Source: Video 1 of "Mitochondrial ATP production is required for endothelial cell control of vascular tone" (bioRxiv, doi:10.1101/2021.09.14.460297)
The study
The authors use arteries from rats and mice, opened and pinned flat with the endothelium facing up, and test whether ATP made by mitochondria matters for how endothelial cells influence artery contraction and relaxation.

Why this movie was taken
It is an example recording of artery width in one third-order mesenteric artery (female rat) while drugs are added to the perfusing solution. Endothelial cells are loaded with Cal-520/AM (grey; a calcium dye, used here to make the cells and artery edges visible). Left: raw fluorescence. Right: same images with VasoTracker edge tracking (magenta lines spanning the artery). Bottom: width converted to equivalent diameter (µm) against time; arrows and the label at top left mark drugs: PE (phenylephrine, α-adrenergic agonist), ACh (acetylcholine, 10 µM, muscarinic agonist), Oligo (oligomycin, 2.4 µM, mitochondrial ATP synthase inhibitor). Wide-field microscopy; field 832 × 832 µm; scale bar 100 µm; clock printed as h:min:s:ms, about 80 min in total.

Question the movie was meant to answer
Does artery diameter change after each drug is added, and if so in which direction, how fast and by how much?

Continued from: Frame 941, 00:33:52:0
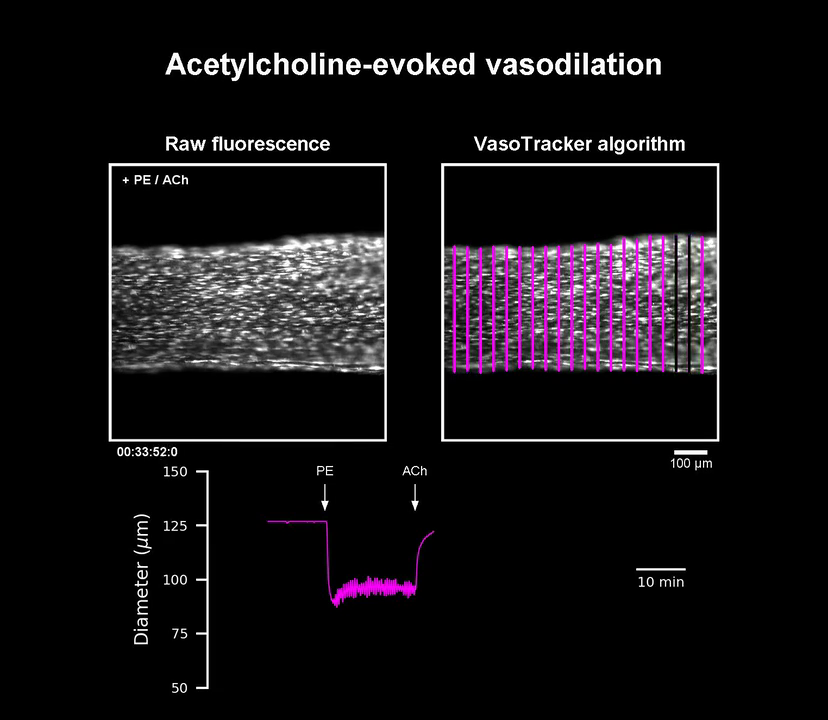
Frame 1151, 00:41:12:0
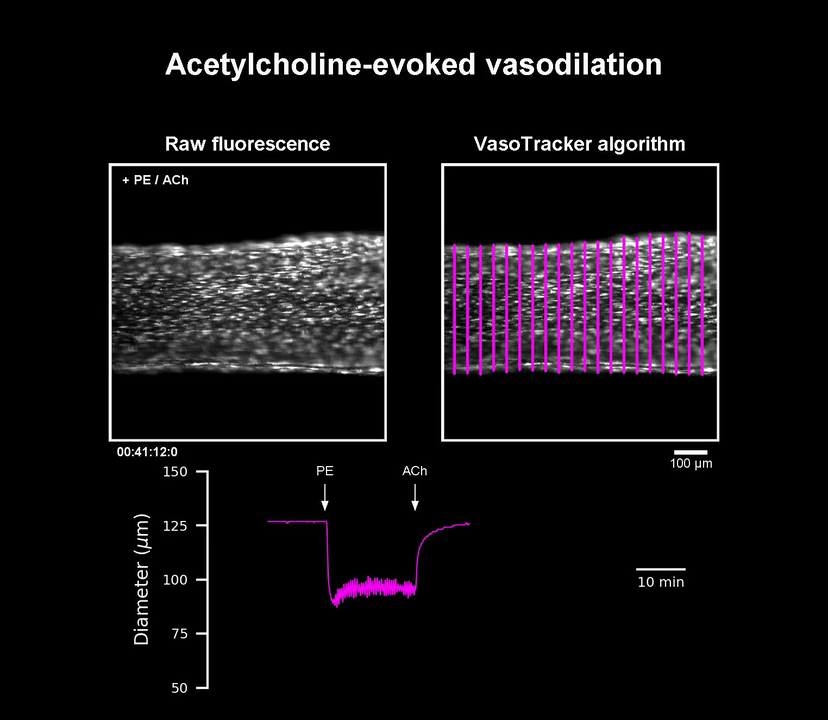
The smooth muscle has now given up almost all its phenylephrine tone. Equivalent diameter creeps from about 122 to 124 µm in the first two minutes or so, then to about 126 µm over the next five, within roughly 1% of rest. Some 95% of the tone held before acetylcholine is gone, with phenylephrine still marked. My idea that residual α1-adrenergic drive was holding the artery narrower therefore applies to very little tone.

The relaxation lasts about 11 minutes without fading and vasomotion does not return. The endothelium is still visibly signalling: roughly eight to ten cells in the central sheet flash clearly at each sampled moment, far more than at rest, with no decline over these minutes. Muscarinic desensitization has therefore not silenced it, though slow loss of phenylephrine responsiveness could still contribute. Because diameter approaches its resting value without exceeding it, large resting tone looks unlikely, but phenylephrine prevents a firm test.

Mean Cal-520 fades by about 17% across the whole sheet and is close to its resting level. Settling calcium, dye loss or bleaching, and a small refocus near 41 minutes could all contribute, so the continuing flashes are the safer sign of calcium activity. The sheet remains aligned and intact.

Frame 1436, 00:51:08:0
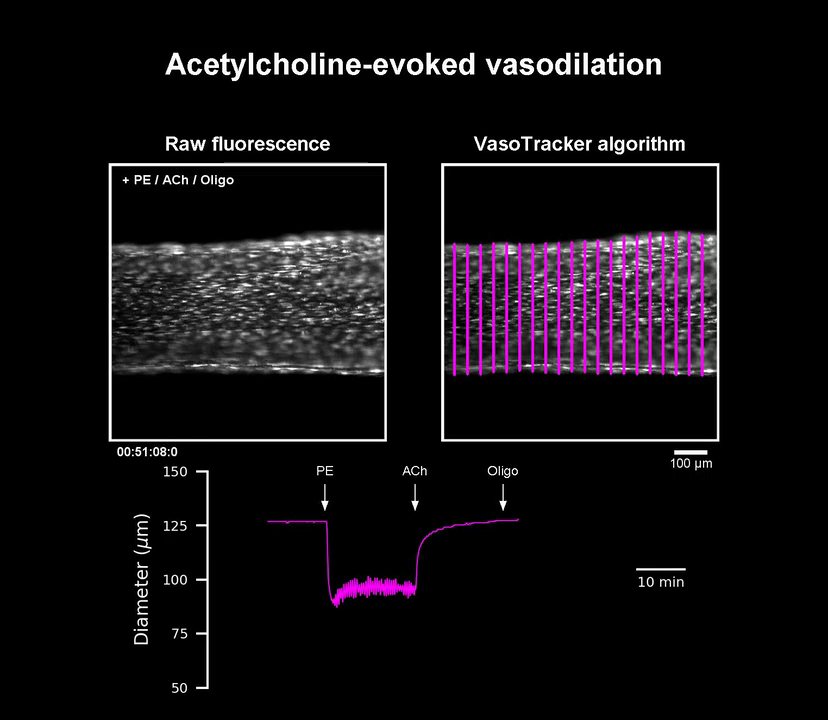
The muscle finishes relaxing, and about three minutes of oligomycin have not yet brought tone back. Equivalent diameter creeps from about 126 to just over 127 µm. It now matches rest or exceeds it by less than 1 µm, which slightly amends my remark that it stays below rest but still argues against appreciable resting tone. Most of this creep precedes oligomycin, marked near 48 minutes, and the trace neither bends nor oscillates afterwards.

The endothelium also goes on signalling. About eight to eleven cells in the central sheet flash clearly at each sampled moment, as many after oligomycin as before, so acetylcholine still drives calcium activity with ATP synthase inhibitor present. The unchanged width therefore has a visible endothelial counterpart and does not need muscle failure to explain it. This is only early evidence: oligomycin needs time to enter, and glycolysis or phosphocreatine may buffer ATP.

Mean Cal-520 fades by about 17% across the sheet at constant width, at a pace already set before the drug. Dye loss, bleaching and small focus steps, as well as slowly falling calcium, could explain that, so it does not indicate an effect of oligomycin. The sheet stays intact.

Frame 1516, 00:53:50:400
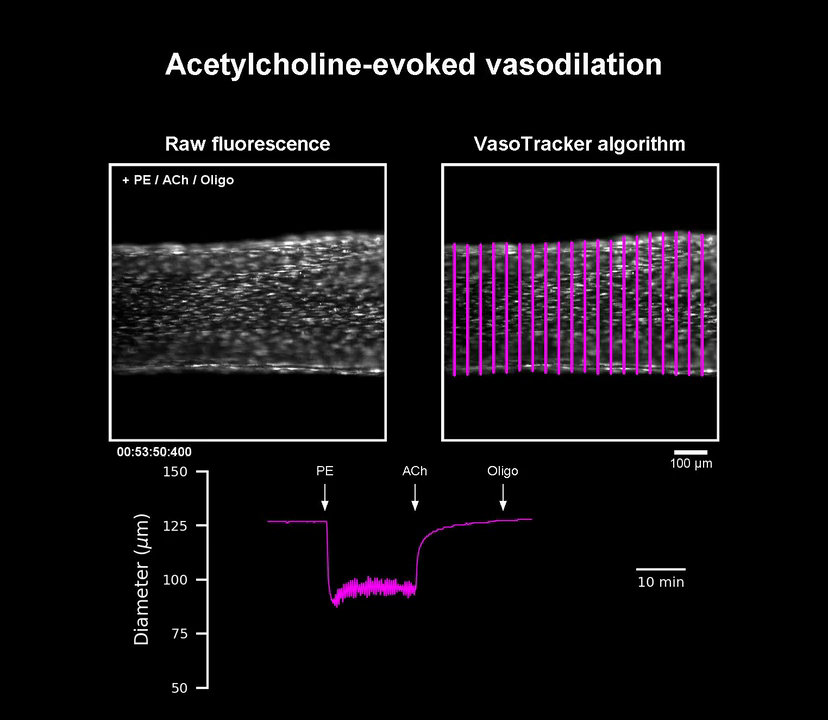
The endothelium's calcium activity collapses about four minutes after oligomycin is marked, although the muscle stays relaxed. Until just before 52 minutes around ten cells in the central sheet flash clearly at each sampled moment; from about 52:00 only about one does, roughly the resting rate, with acetylcholine still marked. Mean Cal-520 falls by about 13% over the interval at unchanged width, part of it with a refocus near 53:20. The cells look as sharp or sharper afterwards, so blur does not hide the flashes, and they keep their positions and alignment.

Loss of mitochondrial ATP is the likeliest cause. In this endothelium oligomycin almost abolishes spontaneous IP3-driven calcium events without emptying the stores, whereas removing glucose does not reduce them (PMC6341391), so glycolysis probably cannot substitute for this task.

Equivalent diameter nevertheless holds near 128 µm, at most about 1 µm above rest, with no vasomotion. Relaxation therefore does not follow these flashes moment by moment. Remaining low calcium, lingering nitric oxide and cyclic GMP, or slowly decaying hyperpolarization could be keeping the muscle relaxed. Muscle too short of ATP to contract, or no longer answering phenylephrine, would look equally wide.

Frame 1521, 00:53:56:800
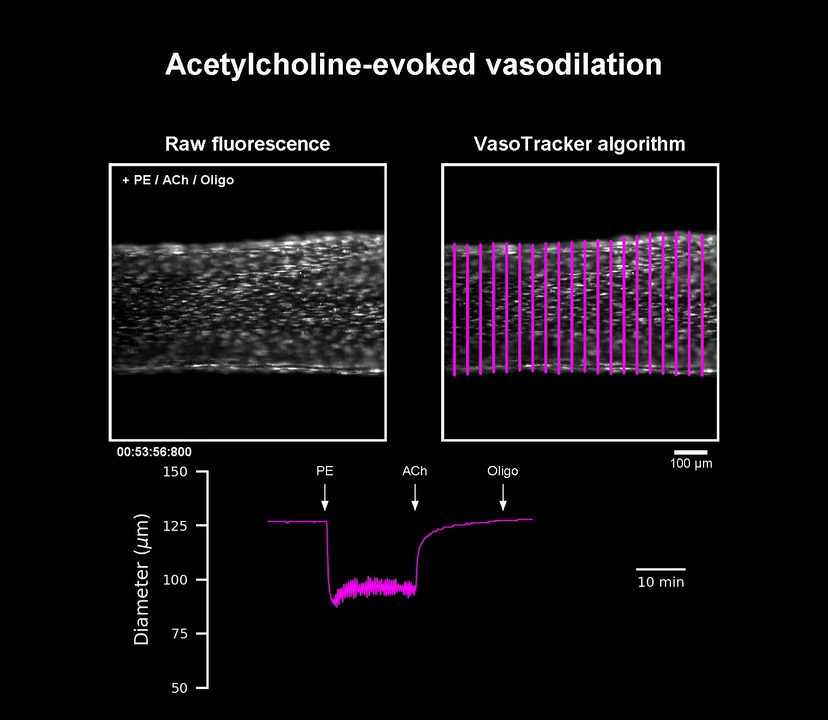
The artery does not visibly change over these 6 s: the muscle stays relaxed, with equivalent diameter still near 128 µm, and the endothelial cells keep the same positions and alignment. At its fastest, phenylephrine narrowed this wall by about 12 µm in 7 s, so an abrupt return of contraction would have been obvious. The interval is too short to reveal slow tone recovery, and it spans only a fraction of a former vasomotion cycle, so it adds little to the case that relaxation persists under oligomycin. It also cannot distinguish that persistence from muscle that can no longer contract.

Cal-520 dims by about 9% everywhere at once while cell outlines sharpen, as a small focus shift would do, so this is not read as a calcium fall. No return of the frequent calcium flashes is seen.

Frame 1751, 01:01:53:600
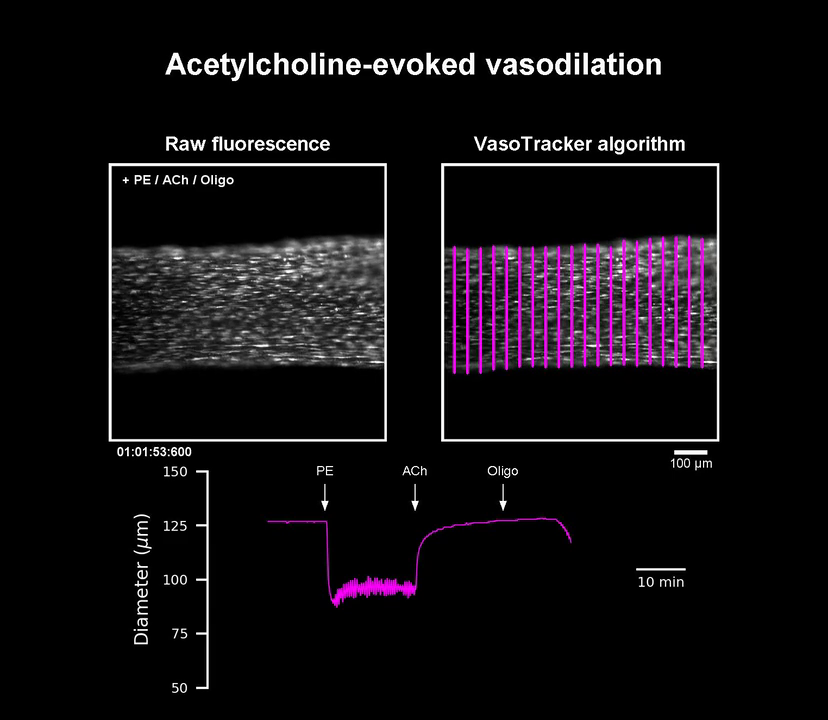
The artery is contracting again about 11 minutes after oligomycin, with phenylephrine and acetylcholine still marked. Equivalent diameter holds near 128 µm until shortly before 59 minutes, then falls to about 124 µm by 60:32 and 117 µm by 61:53. Roughly a third of the acetylcholine-induced widening is lost. The fall is still speeding up, without vasomotion.

The muscle can therefore still shorten, which makes my earlier concern that it was too energy-depleted, or unresponsive to phenylephrine, unlikely. Endothelial calcium flashes stay at about one or two per sampled moment throughout, as sparse as at rest, so endothelial signalling faded some seven minutes before tone came back. That order fits relaxing signals being lost first and α1-adrenergic drive then being unmasked. Below 0.1 µm per second, the narrowing is far slower than phenylephrine's initial effect, fitting gradual loss of inhibition. The lag could be set by decay of nitric oxide's effects or of hyperpolarization, or by further loss of ATP. Impaired calcium removal in muscle could also raise tone.

Narrowing is least at the left end, again suggesting restraint. The endothelial cells crowd into sharper lengthwise rows, especially lower down, so brighter Cal-520 there does not establish a calcium change.

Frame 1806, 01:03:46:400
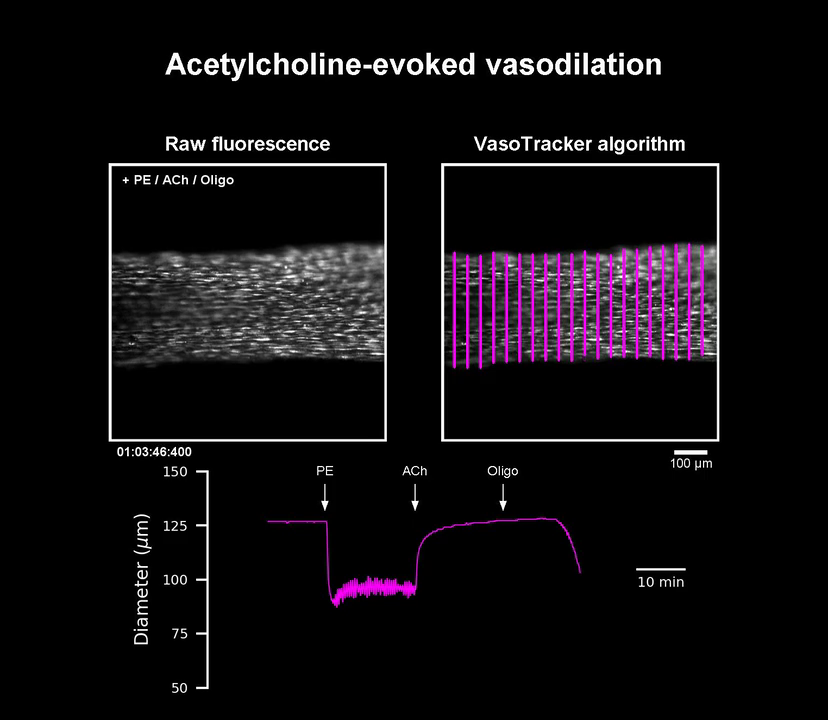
The muscle is contracting faster as acetylcholine's relaxation collapses under oligomycin. Equivalent diameter falls from about 117 to 103 µm in just under two minutes, and the rate rises from roughly 0.09 to 0.15 µm per second. Nearly 80% of the acetylcholine-induced widening is lost, though all three drugs remain marked and the artery is still wider than its 96-97 µm mean before acetylcholine.

The muscle is thus shortening strongly 15 minutes into oligomycin, probably on glycolytic ATP. The acceleration fits endothelial inhibition failing progressively: as hyperpolarization fades, muscle calcium channels could reopen and reinforce contraction. A direct effect on muscle calcium handling would look similar; stopping near the earlier phenylephrine tone would favour simple unmasking, overshoot an added drive.

Vasomotion is still absent, but under phenylephrine it began only after peak contraction. The left end again narrows least. The endothelial cells crowd into denser lengthwise rows; a dim patch toward the left looks defocused, so it does not indicate falling endothelial calcium.

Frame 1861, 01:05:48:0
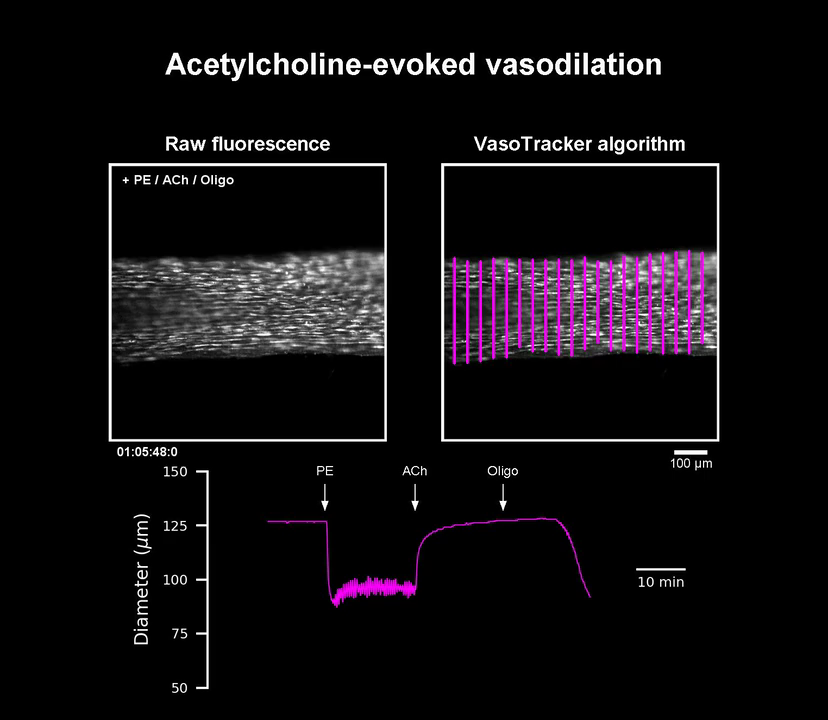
The muscle has now reversed the whole acetylcholine dilation, with acetylcholine still marked about 18 minutes after oligomycin. Equivalent diameter falls from about 103 to 92 µm, crossing the pre-acetylcholine mean of 96-97 µm about a minute in. The rate slows from about 0.12 to 0.08 µm per second without reaching a plateau, probably because little inhibition is left to lose and the compressed wall resists more.

The overshoot of that mean is real. Several tracking lines stop inside a dim lower margin, but the spacing of the endothelial cells, which does not depend on the edges, also shows the middle and right of the strip about a tenth narrower than during sustained phenylephrine tone. It might suggest added drive, such as impaired calcium removal in muscle. However, phenylephrine alone briefly reached 88 µm, so unmasked α1-adrenergic drive could suffice without a direct oligomycin effect on muscle.

The smooth descent shows no vasomotion yet. The endothelium remains an aligned sheet, carried inward in denser rows. From about 64 minutes no clear single-cell calcium flash is found, though crowding makes them harder to detect. The dim left patch persists, probably from defocus.

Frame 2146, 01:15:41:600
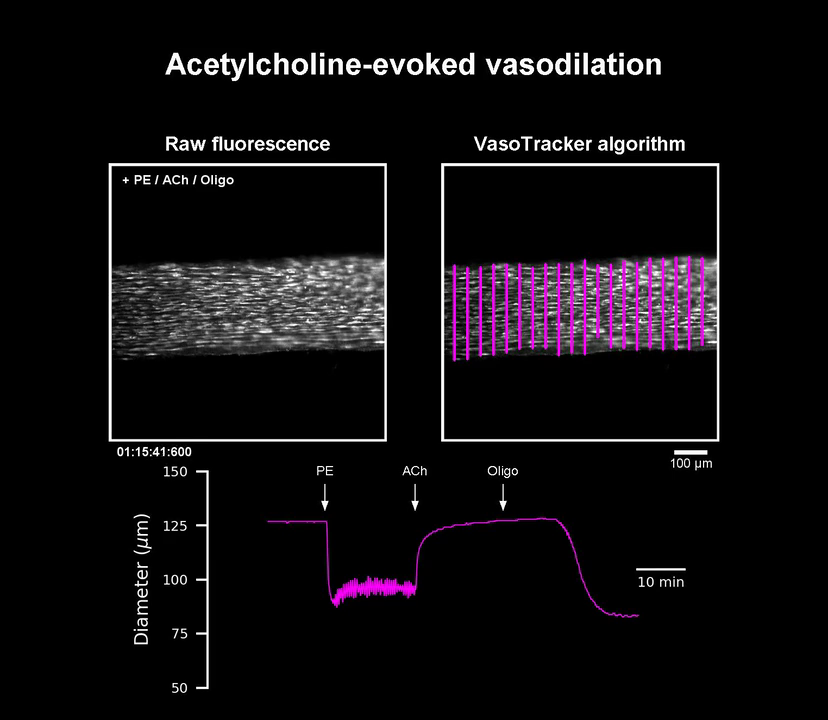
The muscle settles into a strong, sustained contraction, with acetylcholine still marked but no longer relaxing it. Equivalent diameter falls from about 92 to 85 µm in three and a half minutes, then levels near 83-84 µm, about 34% below rest. Holding this tone under oligomycin probably relies on glycolytic ATP.

This contraction is stronger than phenylephrine's own: narrower than its 96-97 µm mean and its brief 88 µm minimum. Some tracking lines miss a dim lower margin, yet the full visible edges and the spacing of the endothelial cells both agree that the strip is narrower than at either earlier stage. Losing basal endothelial restraint as well as the acetylcholine response could explain it. In rat mesenteric arteries, blocking endothelium-dependent hyperpolarization both strengthens phenylephrine contraction and abolishes vasomotion (PMC7418934). Impaired calcium removal in muscle remains an alternative.

That pairing is seen here: ripples of about 1 µm do not amount to the former vasomotion.

The left endothelial patch returns to focus near 70:30 with cells in place, confirming defocus; visible cell loss therefore does not explain the failed relaxation. No clear single-cell calcium flashes are detected, so the sheet is present but apparently quiet.

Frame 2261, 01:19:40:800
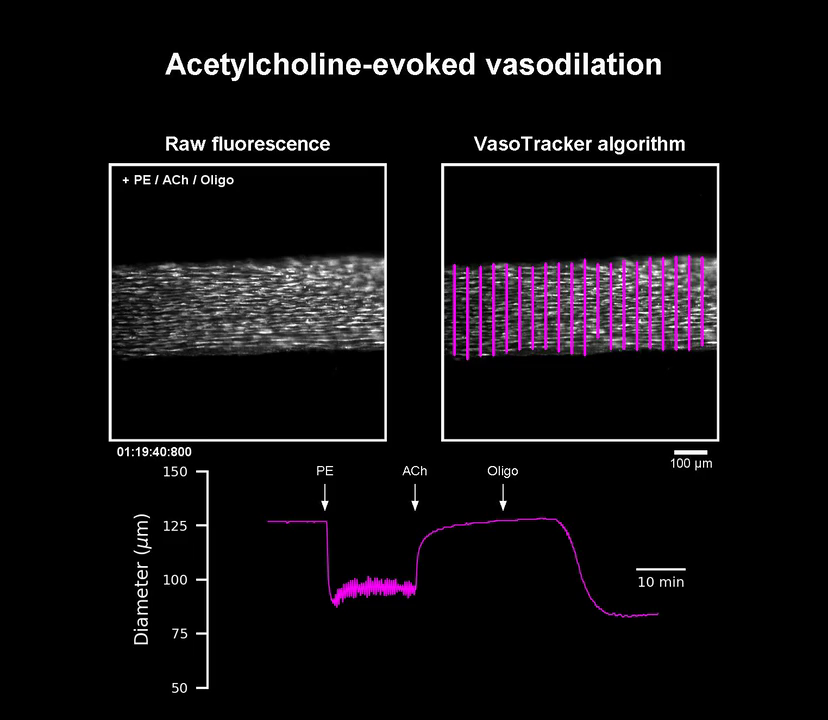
The muscle holds its strong contraction for these last four minutes, and acetylcholine's relaxation shows no recovery about 32 minutes after oligomycin. Equivalent diameter stays near 83-84 µm, drifting up by less than 1 µm, and the small ripples fade instead of growing into vasomotion. The loss of dilation is therefore sustained.

Continued glycolytic ATP supply remains the likeliest support for this tone. Because detaching myosin also needs ATP, a steady hold alone cannot exclude slowly detaching or even rigor-like cross-bridges, though the earlier large shortening required active cycling.

The endothelial cells keep their aligned rows without visible loss, in sharp focus, yet clear single-cell calcium flashes remain absent while mean Cal-520 fades by about 5%, as dye loss or bleaching could explain. Quiet endothelium under continued acetylcholine makes failure of its relaxing signals the favoured explanation, with the break probably at or before calcium release. With no washout, untreated time control or endothelium-independent dilator shown, this one artery cannot exclude fading acetylcholine responsiveness or a direct oligomycin effect on muscle relaxation.

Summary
In this opened artery, smooth muscle sets the width and the endothelium above it can restrain that muscle. Until about 11:50 the muscle rests, holding equivalent diameter near 127 µm, while single endothelial cells occasionally flash with calcium. Phenylephrine then contracts the muscle within seconds. Diameter reaches a minimum near 88 µm in about two minutes, then settles near 96-97 µm with vasomotion of roughly half-minute cycles. Around 30 minutes acetylcholine brightens Cal-520 by about 40% across the endothelial sheet, most likely a calcium rise. The muscle then relaxes, quickly at first and slowly later, until diameter returns to rest with phenylephrine still present. Frequent single-cell calcium flashes continue through this relaxation. Nitric oxide, hyperpolarization or both probably carry the signal to the muscle.

Oligomycin is marked near 48 minutes. At about 52 minutes the flashes fall from around ten per sampled moment to about one, yet the muscle stays relaxed for some seven minutes more. From about 59 minutes it contracts again, and by about 70 minutes diameter levels near 83-84 µm, holding until the end. The muscle can therefore still shorten strongly, probably on glycolytic ATP, while acetylcholine's relaxation is lost. The endothelial sheet stays in place throughout.

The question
The movie clearly answers direction and speed for this artery. Phenylephrine narrows it by about 30% at peak and 24% when sustained (12:07 to 28:24). Acetylcholine reverses about two thirds of this in roughly a minute and essentially all by 51:08. Oligomycin is followed, after about 11 minutes, by a slow narrowing to about 34% below rest (61:53 to 79:40). Some tracking lines stop short of a dim lower margin, so the exact size is approximate, but visible edges and cell spacing confirm that this contraction exceeds phenylephrine's own. Loss of endothelial calcium activity before tone returns points to the endothelium. The answer remains partial, because oligomycin reaches both layers and no time control or washout is shown.

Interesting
1. Endothelial calcium flashes collapse about seven minutes before the muscle contracts. I am fairly sure of the order, less sure of the cause. It fits other work in which oligomycin suppresses IP3-driven endothelial calcium release without emptying stores (PMC6341391), and a companion recording from this study in which acetylcholine's endothelial response is largely lost after oligomycin. Lingering nitric oxide effects, slowly decaying hyperpolarization or remaining low calcium could bridge the gap. Repeating this with faster imaging and a vehicle control, and with nitric oxide synthase or endothelial potassium channels blocked, would separate these.

2. Vasomotion does not return when the muscle contracts again, and the contraction is stronger than before. Blocking endothelium-dependent hyperpolarization has the same two effects in rat mesenteric arteries (PMC7418934), so loss of endothelial restraint is a good candidate. A direct effect on muscle mitochondria is not excluded. Phenylephrine with oligomycin, with and without endothelium, would test this, and a nitric oxide donor at the plateau would show whether the muscle can still relax.

3. Acetylcholine's first sheet-wide calcium rise precedes dilation and then seems to subside into asynchronous single-cell flashes while relaxation continues. The early rise is likely, since width is unchanged; how far mean calcium later falls is uncertain, because dye loss and refocusing also dim Cal-520. Ratiometric imaging would show whether flashes alone can sustain relaxation.

